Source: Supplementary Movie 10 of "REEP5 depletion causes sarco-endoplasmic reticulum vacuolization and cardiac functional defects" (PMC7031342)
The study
The authors ask what REEP5, a membrane protein of the sarco-endoplasmic reticulum, does in heart muscle cells, using cultured mouse cardiac myocytes, mice and zebrafish embryos. In zebrafish they reduce or remove it in several ways, including a translation-blocking morpholino (MO) and CRISPR/Cas9 germline mutation.

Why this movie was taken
It combines two of these approaches. The embryo is a homozygous reep5 CRISPR/Cas9 germline mutant that was also injected with REEP5 MO (1 ng; the methods give injection at the one-cell stage). It is a single-panel, live bright-field movie of the heart region, with no fluorescent marker; colours are those of ordinary transmitted light. The methods describe zebrafish movies taken on a Zeiss AXIO Zoom V16 at x63. Scale bar 20 µm. There are 135 frames; no clock is printed, and the frame interval and the embryo's exact age are not stated for this movie.

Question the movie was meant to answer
In a reep5 mutant embryo given REEP5 MO, how are the heart chambers arranged, and how do the atrium and ventricle beat, in rhythm and relative to each other?

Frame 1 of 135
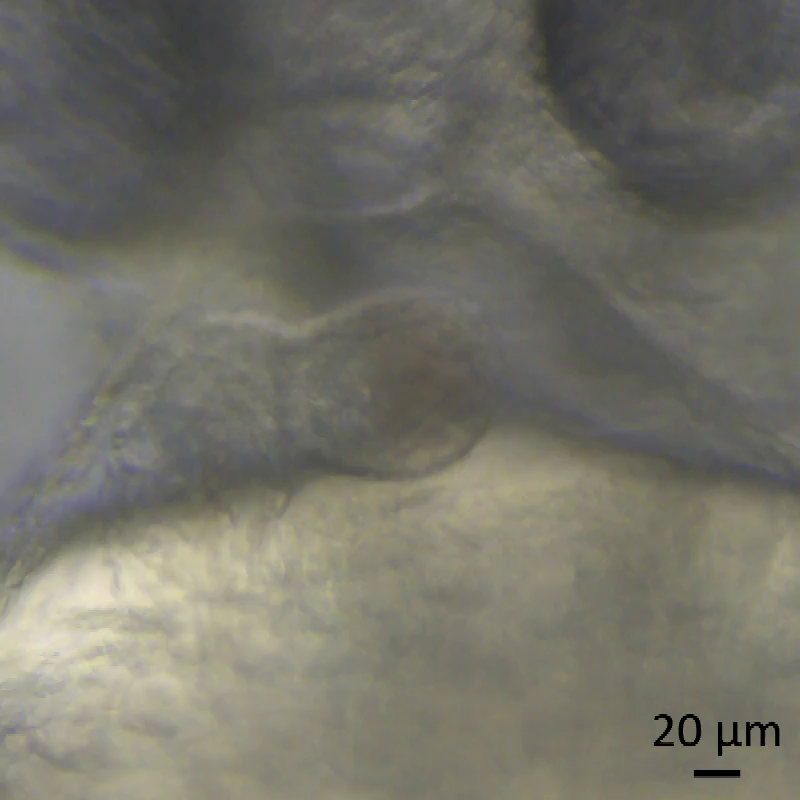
This embryonic zebrafish heart lies in the pericardial cavity between the head, where the two dark eyes flank the midline, and the large yolk. In a normal embryo, pacemaker cells at the venous pole start each beat. The impulse crosses the atrium, slows at the atrioventricular canal, then activates the ventricle, so the chambers contract in turn. In adult zebrafish heart muscle, force depends both on calcium entering across the cell membrane and on calcium released from the sarcoplasmic reticulum (PMC4418605), so losing REEP5, a membrane protein of that network, could weaken or disorganise the beat. Here the germline mutation is combined with the morpholino, and the test is whether the chambers still loop and contract in order.

In this frame blood fills a rounded chamber about 60 to 80 µm across, resting against the yolk; haemoglobin makes its lumen darker than the surrounding tissue. A paler, textured region continues sideways from it past a notch in the upper wall, which may mark the atrioventricular junction. The rounded chamber is probably the ventricle: a pale band of wall lines it, and it lies at the end away from the broad contact with the yolk, where veins would enter an atrium. Flow and contraction order must confirm that. Clear space around the heart may be pericardial fluid or the normal cavity seen from this angle. One still cannot show the phase of the beat, or its rhythm.

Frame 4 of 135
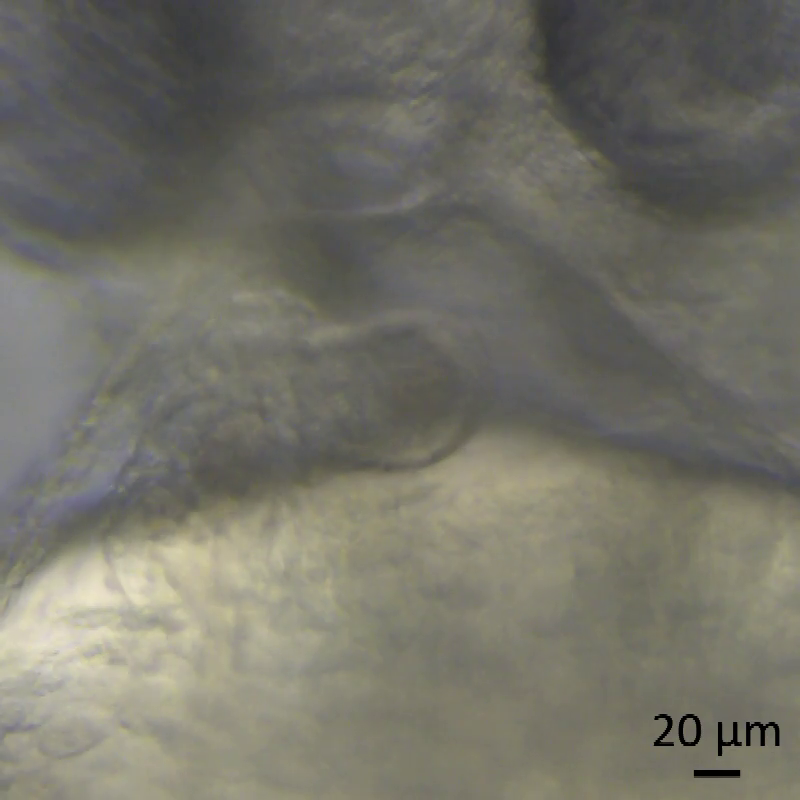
The rounded chamber is contracting and pushing blood out while its neighbour fills, so the two are in opposite phases over this part of the beat. From frame to frame its free wall and upper wall draw inward, shortening it from about 80 to 65 µm between upper and lower walls, and its haemoglobin-dark lumen shrinks and fades without emptying. The paler region meanwhile rises along its upper edge, by roughly 12 µm, and a blood-tinted patch appears near its yolk side, consistent with filling.

The myocytes therefore still shorten together, even with REEP5 targeted twice. The frames report wall motion, not calcium, and in adult zebrafish heart muscle entry across the cell membrane supplies part of the calcium (PMC4418605), so contraction alone does not show that the sarcoplasmic reticulum is working normally.

A ventricle in systole while the atrium refills from veins over the yolk fits this pattern, and the pale band lining the rounded chamber could be the thicker ventricular wall. An atrium emptying into a ventricle is not yet excluded. This partial beat cannot yet show rhythm or conduction delay.

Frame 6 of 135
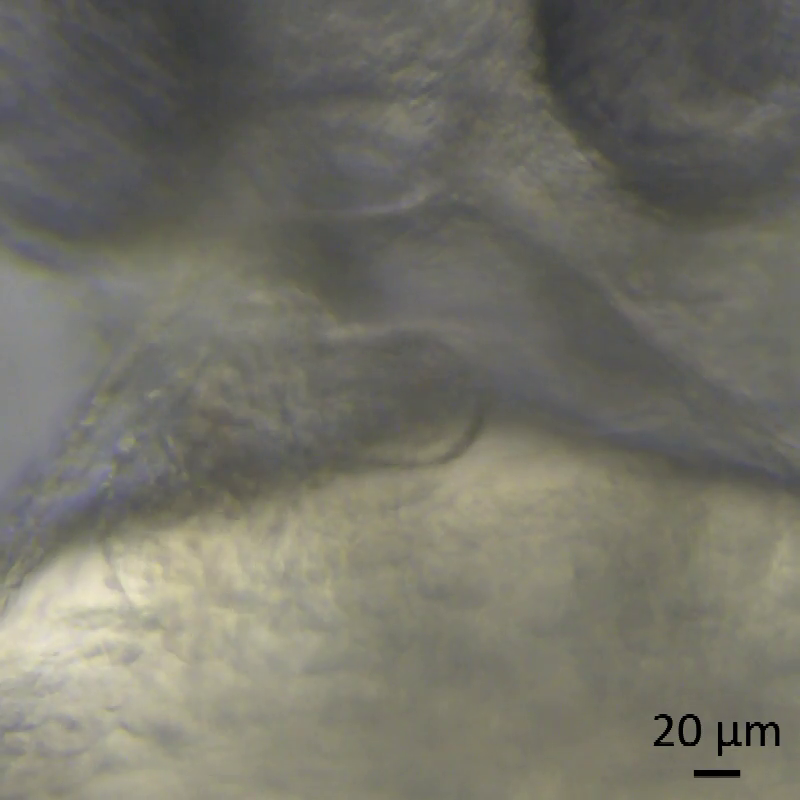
The rounded chamber is still contracting: its lumen keeps losing blood while the upper wall moves a few micrometres further inward, taking its height from about 62 to 57 µm. The haemoglobin tint that remained near its free end has largely faded, and a more distinct blood-tinted patch now lies deep in the neighbouring region, well away from the notch. The free end moves outward by roughly 5 µm as the girth narrows. The chamber is probably lengthening or swinging as its walls close in; nothing here shows that myocytes at that end have begun to relax, and an outline in one focal plane cannot measure local shortening.

Blood loss on one side and filling on the other extends the opposite-phase pattern. The new blood in the neighbour appears at its yolk side rather than at the notch, which fits an atrium filling from the yolk veins better than a ventricle receiving blood through the canal. It still does not prove where that blood comes from.

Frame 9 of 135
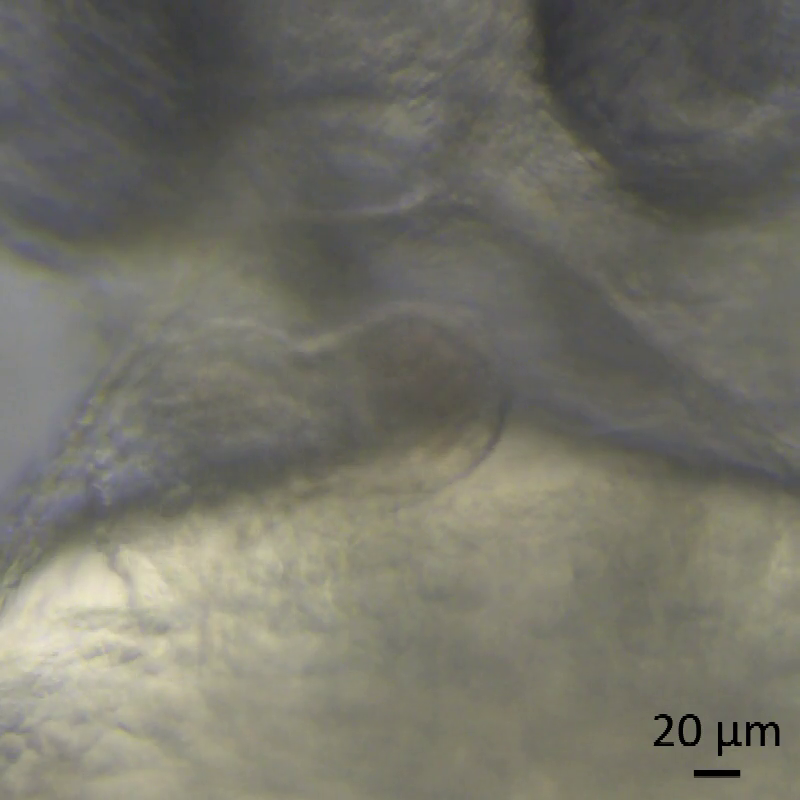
The rounded chamber finishes its contraction and then abruptly refills as the neighbouring chamber contracts. Its upper wall keeps collapsing until frame 8, leaving a lumen perhaps 40 µm high with little tint, while its free end slides outward by a further 15 to 20 µm. By frame 9 it is round again, about 80 µm high and dark with haemoglobin.

The neighbour holds most blood at frame 8. Its upper edge has already begun to sink by frames 7 to 8, before the rounded chamber widens, and by frame 9 it has dropped by roughly 12 µm; about half of the extra tint has then left it, and the rest is drawn out in streaks toward the notch. Contraction of the neighbour therefore comes just before the other chamber fills, as expected if an atrium drives blood through the atrioventricular canal into a relaxed ventricle. This favours the rounded chamber as ventricle, though an atrium recoiling and filling while a ventricle ejects remains possible.

The ventricular muscle must have relaxed enough to accept this blood within about one frame. That does not single out reuptake by the sarcoplasmic reticulum: sodium-calcium exchange also removes calcium in adult zebrafish heart muscle (PMC4418605), and with no frame interval the speed cannot be put in seconds.

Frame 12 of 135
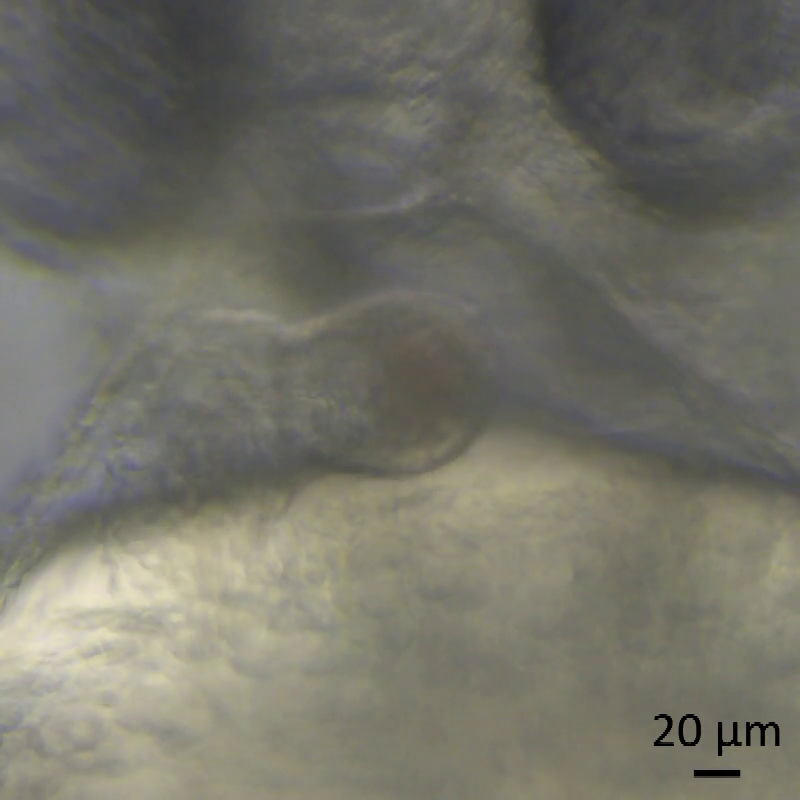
The rounded chamber finishes filling and begins its next contraction, while its neighbour passes from emptying to refilling. At frame 10 the rounded chamber is at its fullest and darkest with haemoglobin, and the neighbour's upper edge is at its lowest. By frame 12 the rounded chamber's yolk-side wall has drawn up by about 10 µm and its free end has pulled in by about 8 µm, although the upper wall stays high. The neighbour's upper edge has already risen again by roughly 10 µm.

The earliest shortening is therefore at the yolk side and free end. That may reflect where excitation arrives first, or just the heart swinging in its cavity. Handover takes about one frame, as expected if the neighbour is an atrium whose beat fills this probable ventricle, though alternation alone cannot exclude the reverse.

The heart has nearly returned to its starting state, so one cycle lasts roughly 10 to 12 frames; regularity needs more beats.

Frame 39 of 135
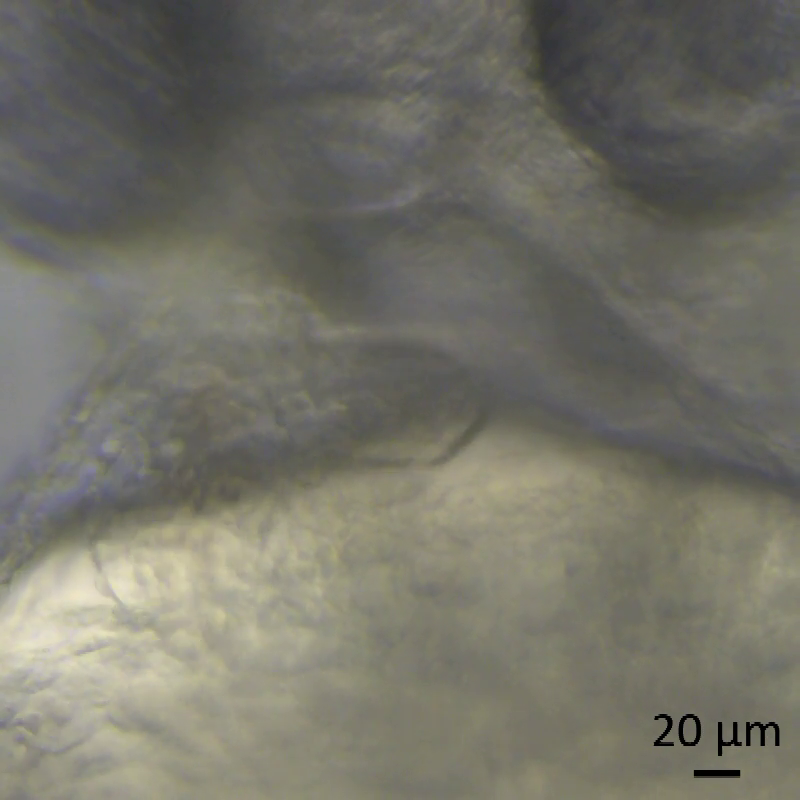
The heart keeps a steady alternating beat, with one contraction of each chamber per cycle. The probable ventricle is fullest at frame 10, again at 21 and again at 32, two cycles of about 11 frames, and its late-contraction state at frame 28 returns at frame 39. No dropped beat or drift in phase appears, so pacemaking and conduction between the chambers are holding despite REEP5 targeting.

The ventricle again narrows, from about 90 µm when full to 55 to 57 µm at frame 39, over several frames. In the beats completed so far it refills within about two frames of its smallest state, as its neighbour drains. While it contracts, blood collects in the neighbour far from the notch and along the yolk margin. That is where venous inflow would arrive, which strengthens the atrium label, though backflow through the canal is not excluded.

The chambers still lie side by side with little overlap. The looped fish heart is a flat S (PMC8354640), so this arrangement does not by itself indicate failed looping, and viewing angle and unknown age limit any finer reading.

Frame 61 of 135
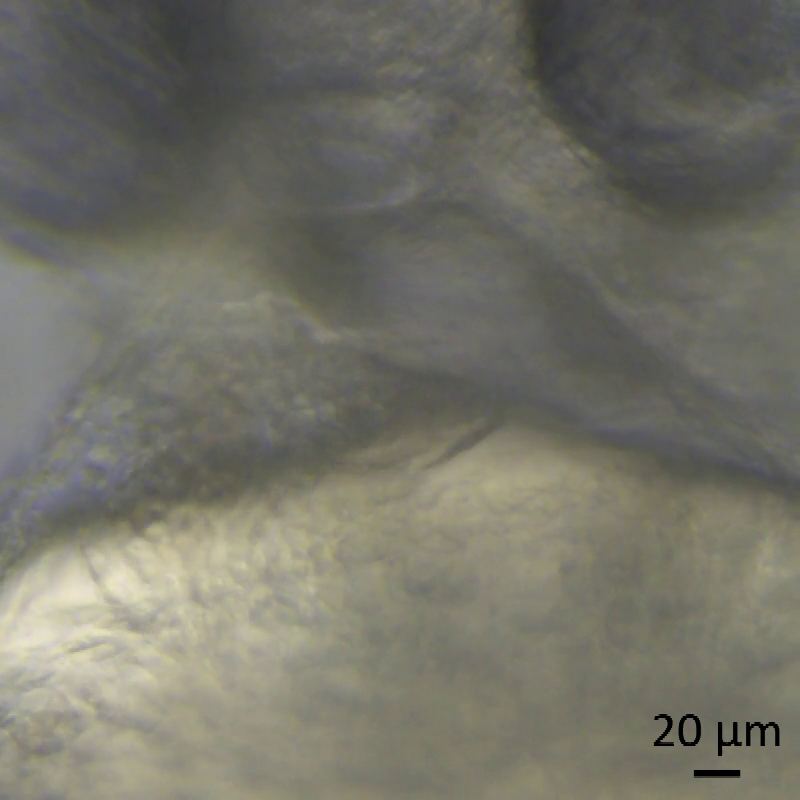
The heart is still running the same coupled beat about two cycles later. The probable ventricle nears its smallest state at frames 39, 50 and 61, and is fullest at frames 43 and 54, 11 and 22 frames after its maximum at 32. A period close to 11 frames is therefore holding, with one atrial and one ventricular contraction per cycle and no skipped beat. At frame 40 the ventricle closes to about 40 µm, so contraction runs one frame beyond the state seen at 39.

This interval gives better evidence for flow direction. The blood-tinted patch in the neighbour at frame 51 has half faded by 52 and is gone by 53, just as the ventricle balloons and darkens. As the ventricle then loses its blood over frames 55 to 58, no equally distinct patch appears in the neighbour. That favours atrium-to-ventricle flow over large backflow, though the outflow tract is not visible.

The neighbour's patch is more spread out at frame 61 than at 39, though its overall tint is much the same, so this is probably a difference in how the blood is distributed rather than in filling. The side-by-side arrangement has not changed, and contraction shows no obvious progressive weakening despite REEP5 targeting.

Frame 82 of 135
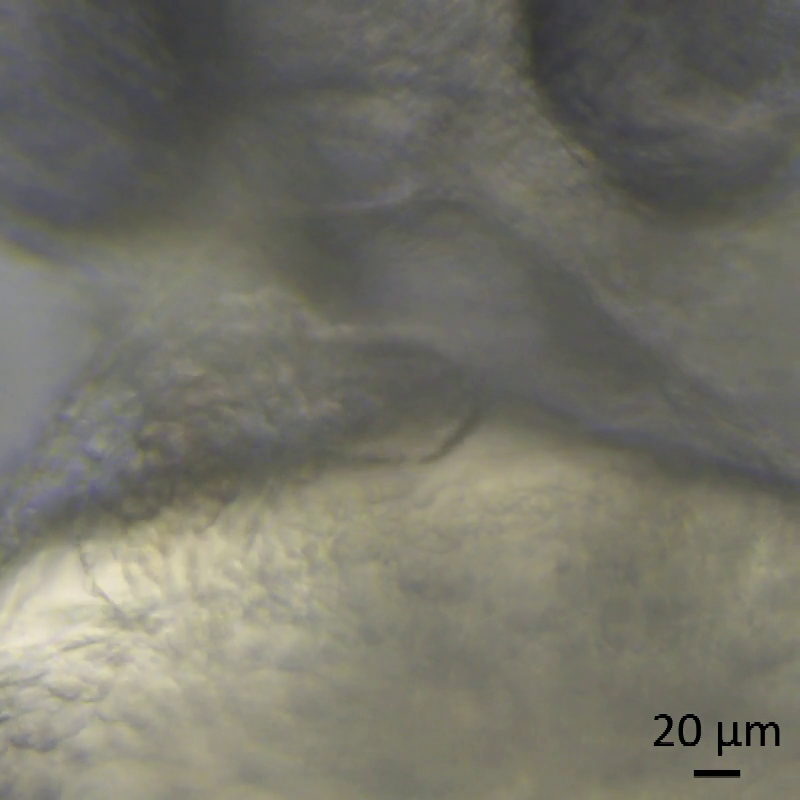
The heart keeps its coupled rhythm through two more beats, with the ventricle fullest at frames 64 and 75, and the probable atrium fills from the venous side. Blood tint first gathers along the neighbour's yolk margin, far from the notch, strengthening over frames 79 to 81. It spreads deeper into the chamber by 82. The previous beat goes further: the tint lies centrally by frames 71 to 72, is drawn toward the notch at 73, and has left by 74 as the ventricle balloons. Tint therefore moves in one order through each beat, yolk margin, then atrium, then ventricle. That order fits venous inflow followed by atrial ejection, and blood flowing back through the canal would be expected to enter the atrium from the notch side.

The ventricle fills in about two frames but loses most of its visible blood more gradually, over frames 75 to 79, while its wall keeps narrowing to 82. Frame 82 matches 71, and 72 nearly matches 61, so the period remains near 11 frames. The ventricle looks larger at 82 than at 61 because it is slightly earlier in the beat, not because it is weakening. The atrial patch is clearer at 72 than at 61 probably because 72 falls slightly later in the beat; it is strong at 62 as well, so no beat-to-beat difference in filling is shown. The chambers remain side by side.

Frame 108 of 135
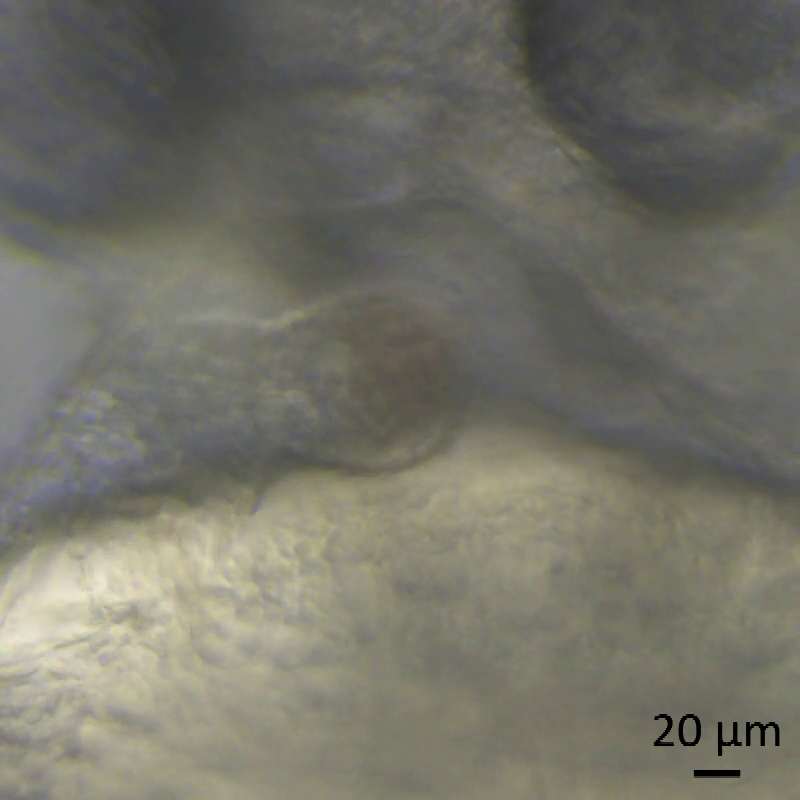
The heart repeats the same ordered beat with no sign of failing. The probable ventricle is fullest at frames 86, 96 and 107, and frames 97 and 108 catch it just past its peak. Counting from its maximum at frame 10, nine beats fit in 97 frames, a period of about 10.8 frames, which argues against drift in pacemaking. At 107 it is about 90 µm high and dark with haemoglobin, as at frame 10, so its peak filling has not visibly declined.

The ventricle loses most of its tint by frame 100 but keeps narrowing until 105. Blood tint meanwhile builds in the neighbour from about 102 to 105, then is gone by 106 to 107 as the ventricle fills, again favouring atrium-to-ventricle flow.

A sharp crease forms beneath the chamber junction as the atrium empties: it is deep at 96 and 107, shallower at 97 and 108, and absent at 105. It runs into the outlines of both chambers, so it is probably the wall at the atrioventricular groove, drawn in as the atrium shortens and the ventricle rounds up beside it. The chambers remain side by side; REEP5 targeting has not uncoupled them, though subtler weakness would need a control.

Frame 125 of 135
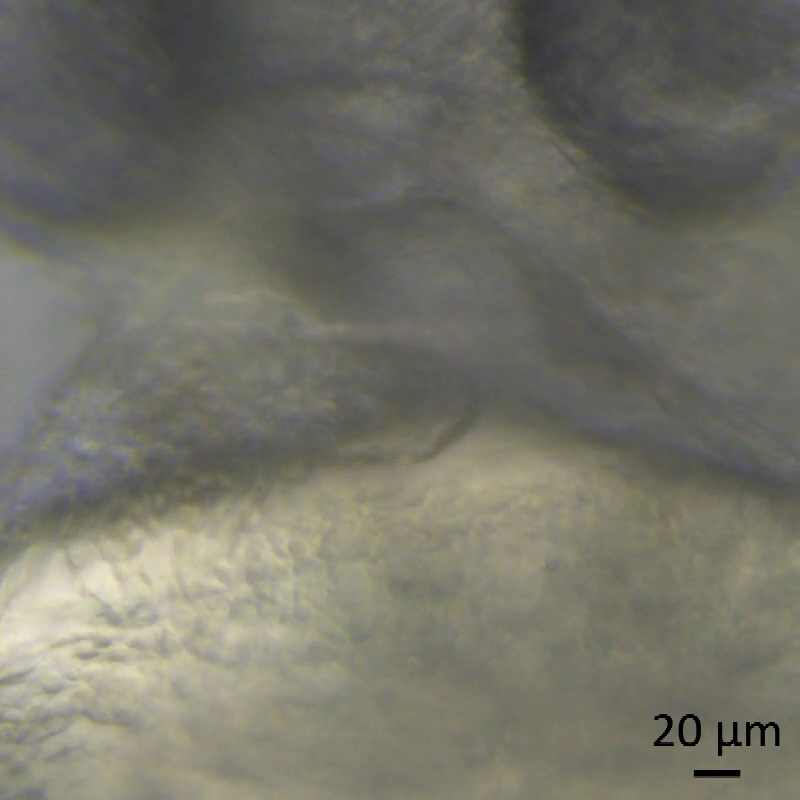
The heart keeps its ordered, coupled beat, and this cycle shows clearly where the probable atrium gets its blood. As the ventricle contracts over frames 121 to 125, small granular bodies, probably blood cells, collect along the yolk margin. A blood-tinted patch then builds deeper in the neighbour. That fits venous return across the yolk surface into a relaxing atrium, and makes backflow a less likely main source.

By frame 115 the ventricle is nearly empty while its neighbour holds spread-out blood. By 117 the ventricle is round and dark and the neighbour has lost its tint. The crease at the atrioventricular groove is deepest at 117, shallows by 119 and is gone by 121, so it appears only while the atrium is emptied and the ventricle full.

The ventricle is fullest at 118, 11 frames after 107, and frame 119 matches 108 while 125 resembles 114, so the rhythm persists. Neither the side-by-side arrangement nor the contraction strength has visibly changed, so REEP5 targeting still leaves atrioventricular coupling intact.

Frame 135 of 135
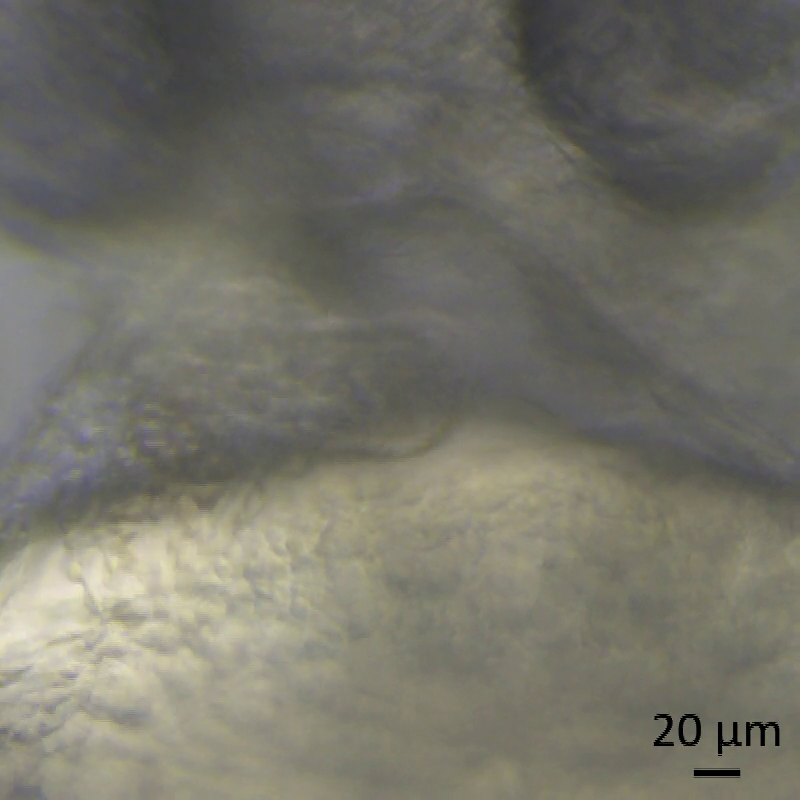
The heart completes one more coupled beat, and venous return appears to pulse in time with atrial relaxation. The ventricle fills over frames 127 to 128, reaching 80 to 90 µm high and dark with haemoglobin, as the emptied atrium again draws in the crease at the atrioventricular groove. It is still blood-rich but narrower at 130, has lost most of its tint by 132, and keeps narrowing to about 58 µm by 135. Meanwhile, faint streaks, probably blurred moving blood cells, cross the yolk surface toward the atrium from about 129, once the atrium has emptied, and blood gathers at its margin by 132 to 133. This strengthens the atrium label.

Eleven beats since frame 10 put the period at about 10.7 frames. Successive fillings of the ventricle are 10.3 to 10.9 frames apart, no more scatter than one-frame sampling would give, and each follows one atrial emptying. Pacemaking, one-to-one coupling and contraction of both chambers therefore persist across the movie despite REEP5 targeting. The chambers stay side by side, with no sign in this view that looping has failed; judging finer position, or reduced output, needs a stage-matched control.

